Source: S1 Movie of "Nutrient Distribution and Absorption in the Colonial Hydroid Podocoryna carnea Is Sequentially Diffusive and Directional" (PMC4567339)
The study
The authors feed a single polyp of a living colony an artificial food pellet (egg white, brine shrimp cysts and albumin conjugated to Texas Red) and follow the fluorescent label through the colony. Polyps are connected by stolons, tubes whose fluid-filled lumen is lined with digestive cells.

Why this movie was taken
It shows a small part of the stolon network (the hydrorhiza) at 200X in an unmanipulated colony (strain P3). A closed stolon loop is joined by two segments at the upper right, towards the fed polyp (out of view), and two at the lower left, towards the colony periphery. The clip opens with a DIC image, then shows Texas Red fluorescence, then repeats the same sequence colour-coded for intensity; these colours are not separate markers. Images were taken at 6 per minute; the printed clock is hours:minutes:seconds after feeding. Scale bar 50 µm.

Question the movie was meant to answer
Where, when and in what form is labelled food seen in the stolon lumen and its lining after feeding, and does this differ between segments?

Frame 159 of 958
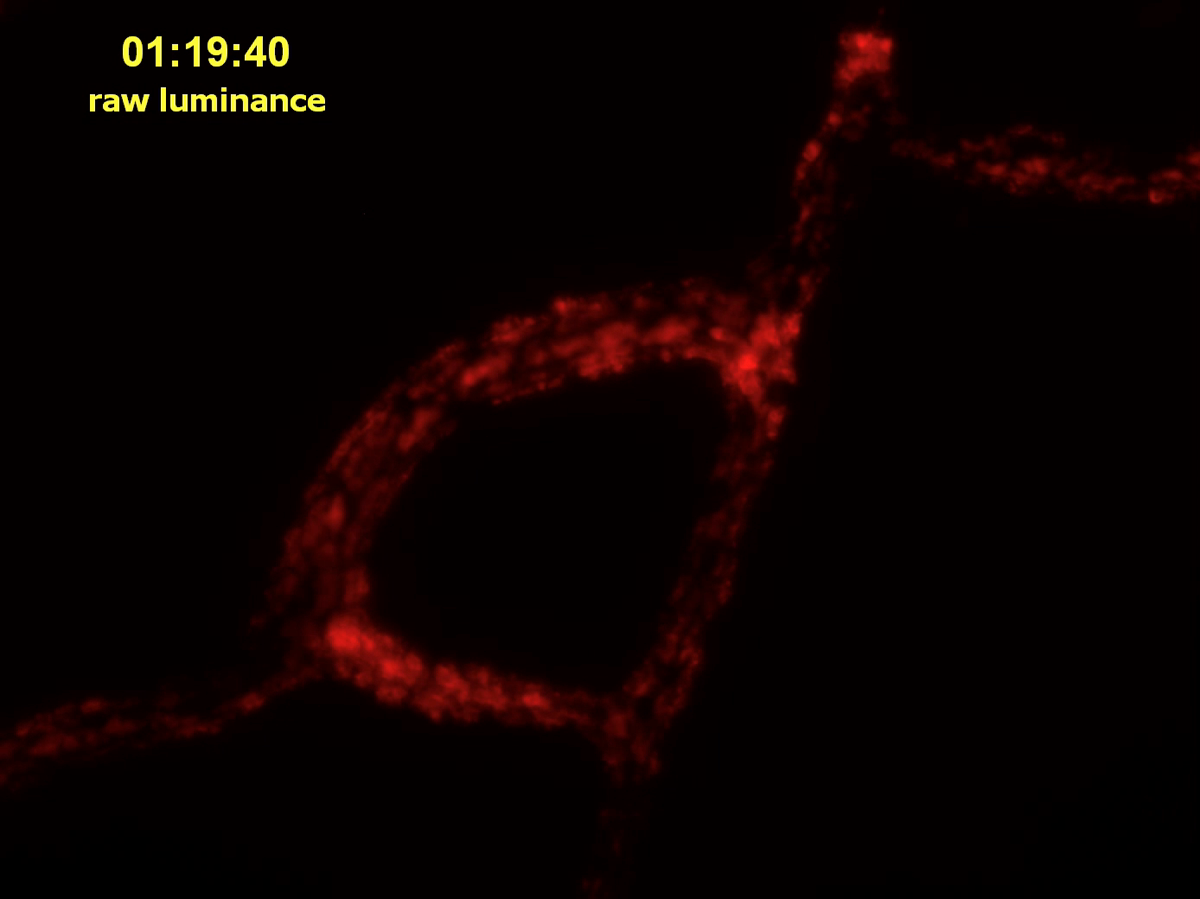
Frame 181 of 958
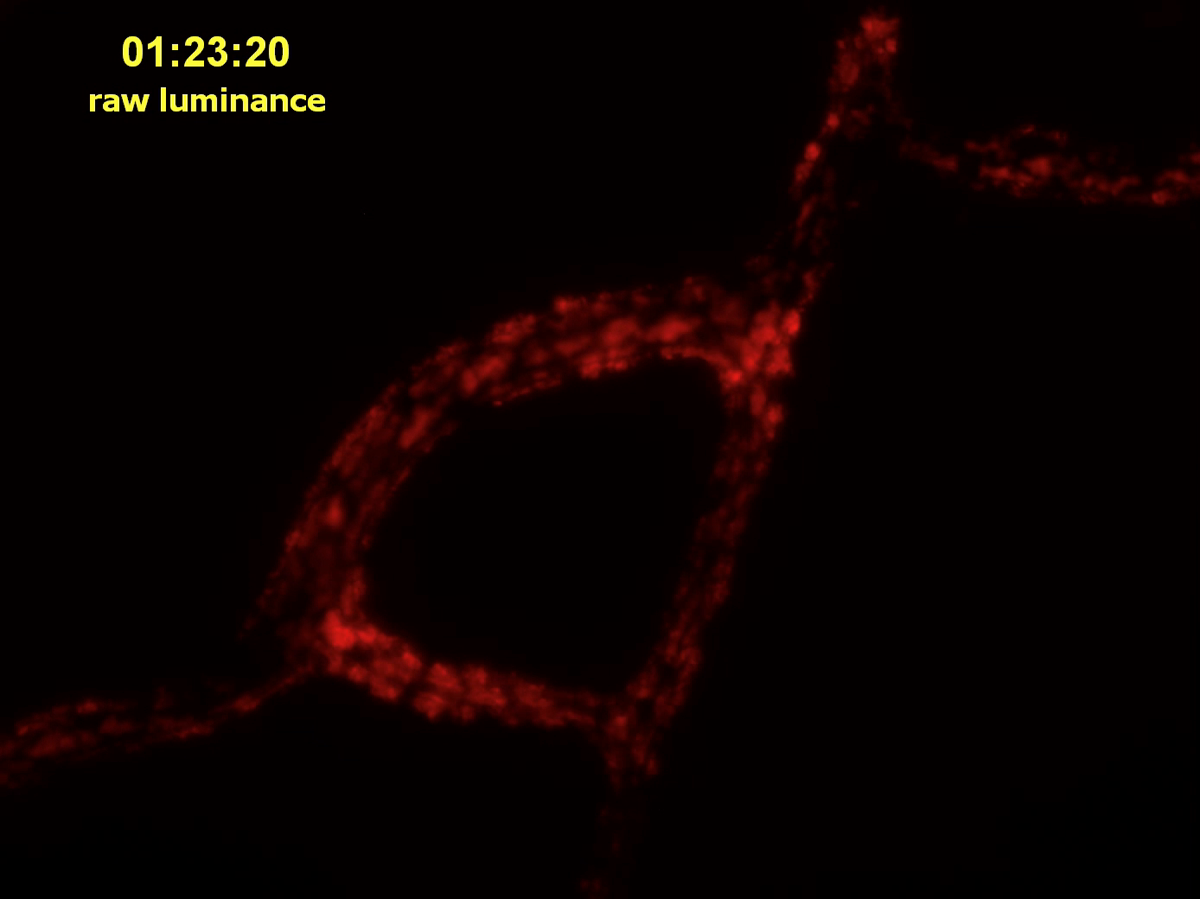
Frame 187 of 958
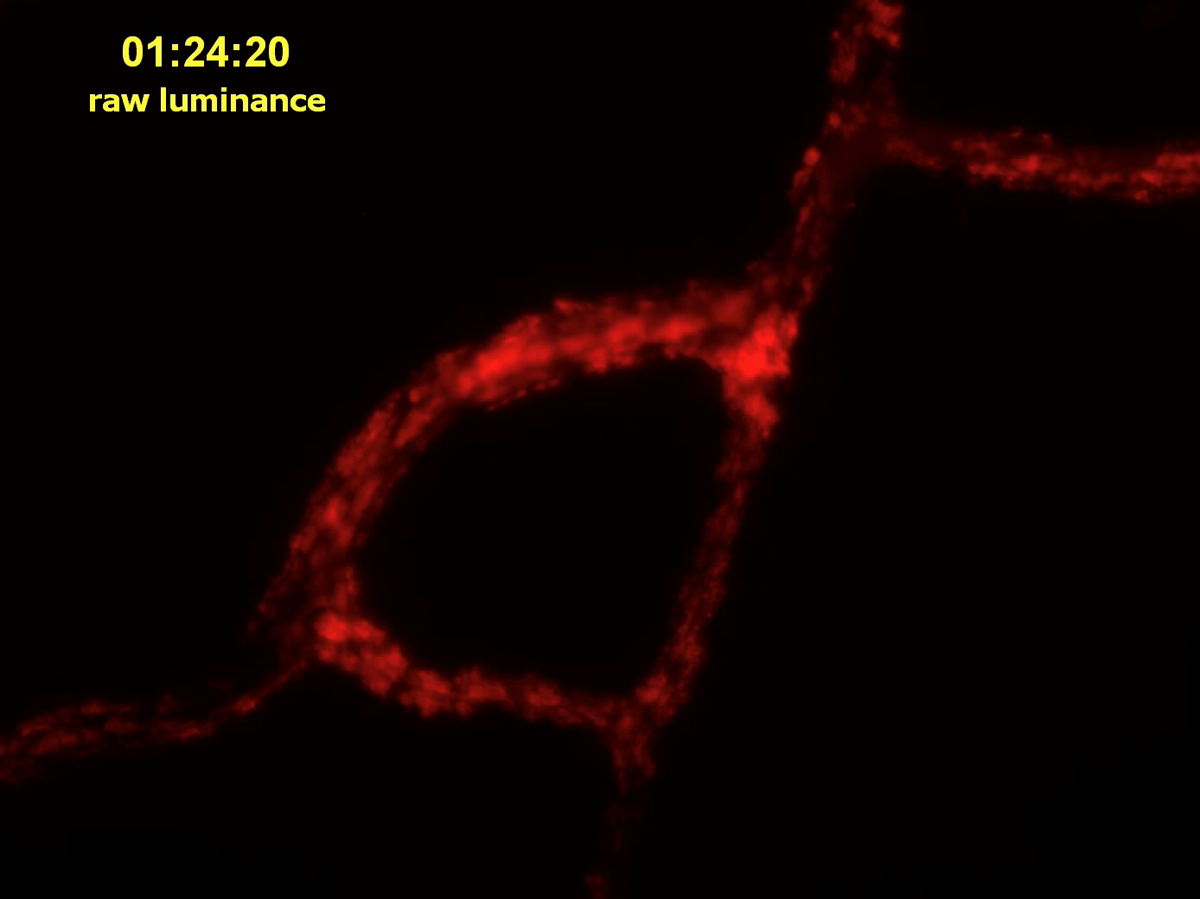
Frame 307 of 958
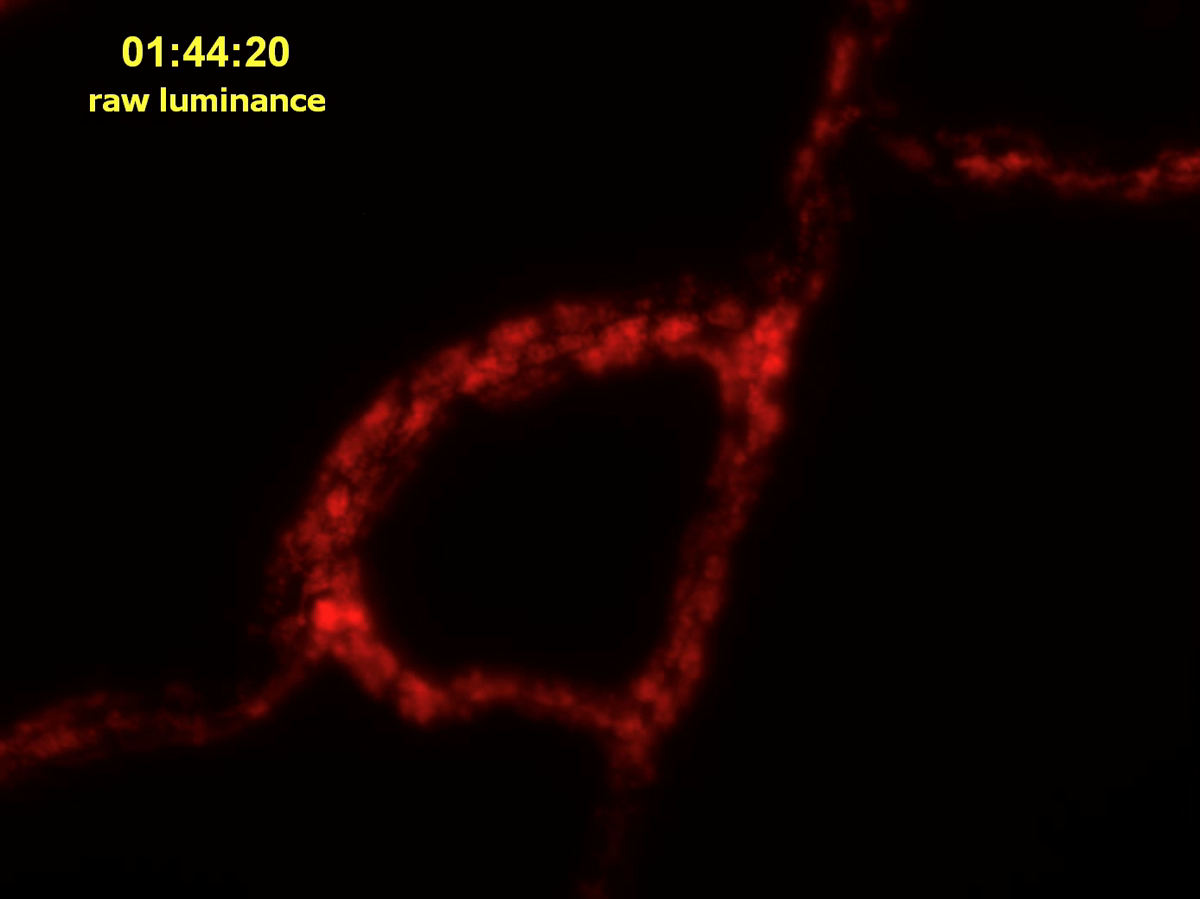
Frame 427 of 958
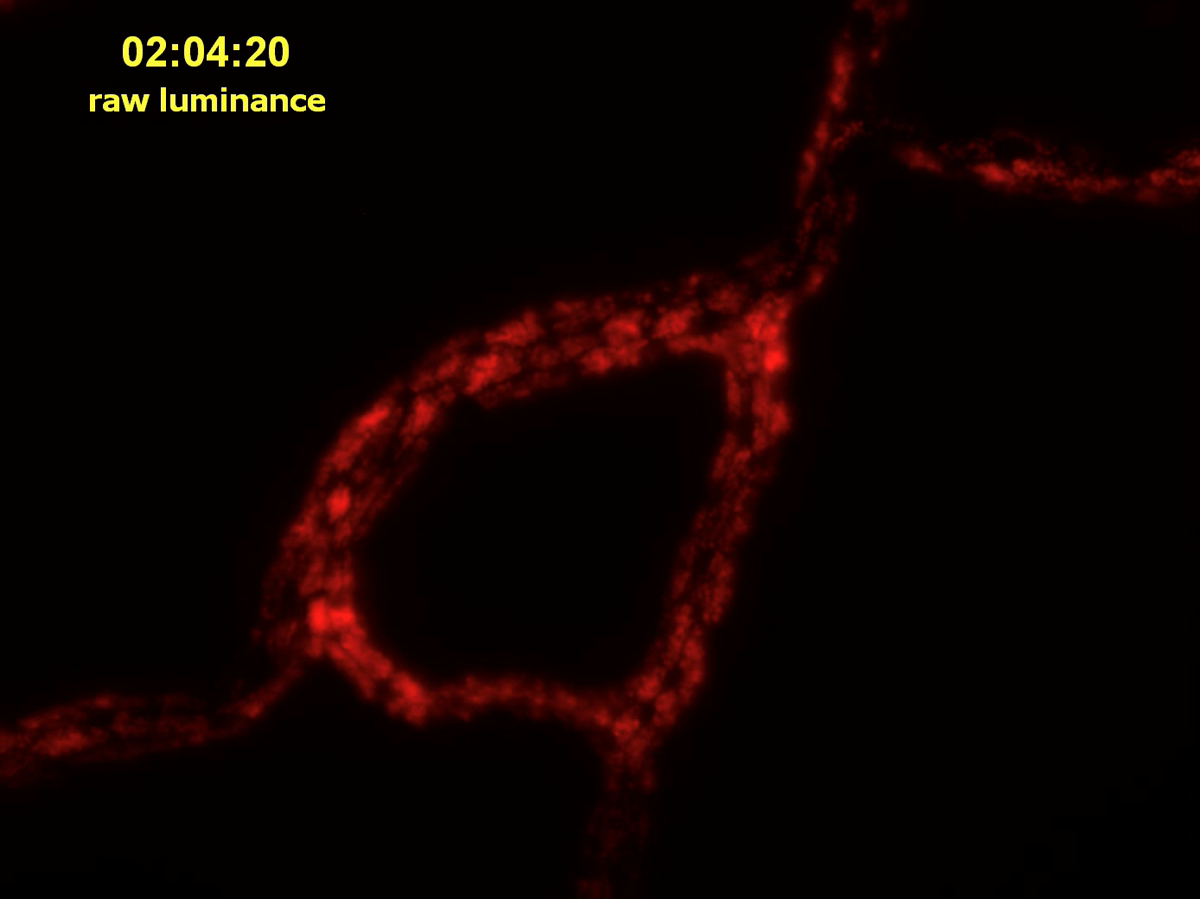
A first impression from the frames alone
The closed loop ends up with more label than the stretches that feed and drain it. Seen: by about 1:20 and to the end, all loop arms carry dense label. The joining segment, the start of the side segment toward the fed polyp and the neck of the peripheral segment off the outer arm stay sparse. Smooth or packed food was seen filling or crossing these sparse stretches (frames 39, 515, 561, 661). The loop's own upper and outer-lower junctions are among the brightest places, so junctions as such do not lose label. Inference: a loop fed and drained at two sides may have slow or stagnant flow, so food stays longer in contact with digestive cells. Stolon fusion might then create local nutrient traps. Local differences in digestive cells are an alternative. This is one loop.

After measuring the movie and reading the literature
A stolon loop keeps more food label
In this hydroid colony one small closed loop of connecting tube ended up about two and a half times richer in food label than the tubes feeding and draining it, which the authors already plot and attribute to food jamming in the loop.

What was not tested comes first. No movie tracks flow inside a loop, no loop was cut, and digestive cells were not counted. There is one loop here, and the one other small loop measured, in S4, went against a general effect: 2 of 2 arms were dimmer than the feeding stolon at 3 of 3 time points, although at lower magnification and much later after feeding.

The observation itself is real. After one polyp is fed, label enters this network and is taken up by the lining. By the end, 4 of 4 loop arms hold more label per length than 9 of 9 strips outside, about 2.5-fold on average. Saturation is negligible. Per lit area the gap shrinks to 55-67 against 25-49. Two details speak against the first reader's wording: the inner arm was still dim at about 1:20, and early on one peripheral segment was brighter than every arm.

Why is less clear. Packed food jams in the loop, and jammed loop positions end brighter (82 against 55). But food also jammed in most of the joining, top and side segments, and those stayed near 30. Outside the loop, more jamming brought little or no more label, and at matched jamming loop positions kept about 1.5 to 3 times more under every setting tried with enough positions. The loop led before the large packed boluses too. So in this network jamming is part of the story but not all of it. The rest could be more absorptive lining, or simply a deeper lining seen by wide-field imaging; neither was measured. DIC gave no clear support.

Patchiness is a serious limit: ten strips in the loop-free S2 network vary fourfold. Positions within this network are neighbours, not independent samples.

The source paper already reports the finding. Fig 5 plots this movie with the loop highest, and the text attributes it to temporary clogging. I did not see, in the passages read, a claim that fused loops in general trap nutrients, or mention that clogged inputs stayed dim. Three related papers that I opened do not address loop retention. I score it low: confirmed, already plotted and explained, with a modest, single-network caveat to the published cause.

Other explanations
1. Loop shape causes slow or stagnant flow: about 15%. For: 4 of 4 arms end above 9 of 9 outside strips. Against: 1 loop; S4 loop 2 of 2 arms dimmer at 3 of 3 times, though late and at low magnification. No flow test.
2. Lodging alone (authors): about 15%. Against: matched-lodging comparison and dim clogged inputs.
3. Lining differences alone, without lodging: about 10%. For: the loop led before the large boluses. Against: DIC darkness does not predict label over 13 strips (rho 0.29, p = 0.34); inner-arm bins follow lodging. Labelled width tracks retention (rho 0.94), but both come from fluorescence.
4. Ordinary patchiness: cannot be excluded as the reason this loop stands out. Ten strips in loop-free S2 vary 4.0-fold (15.6-61.7, CV 0.36).
5. Saturation or gain: excluded for the contrast. Wide-field depth: not excluded.

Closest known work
Nearest: PMC4567339 (source; opened, passages). Same movie, contrast and lodging explanation. Left over: my check that clogged inputs stay dim and that loop bins exceed outside bins at matched lodging.
PMC3743812 (opened, passages): muscle anatomy and lumen closure, same strain; nothing on retention in loops.
PMC4659590 (opened, passages): blebbistatin stops flow; no loop retention.
PMC4582120 (opened, passages): polyp-stolon junction valve; no loop retention.
PMC4892489 (abstract only): colony form on grooves.

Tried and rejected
Wide strips picked up junction light; replaced by exclusive strips. Simple DIC shift failed; rotation plus shift worked. DIC darkness and texture gave no significant relation to label. Exposure vs retention over 13 strips: rho 0.53, p = 0.06. My first count of 60 inner-arm bins 'never lodged' depends on threshold: 0 to 66 over the settings, still retaining 47-59 when any remain. First S4 measurement was unaligned and was repeated with realignment. Four searches found no hydroid paper on loops as nutrient traps; coverage is PMC titles and abstracts.

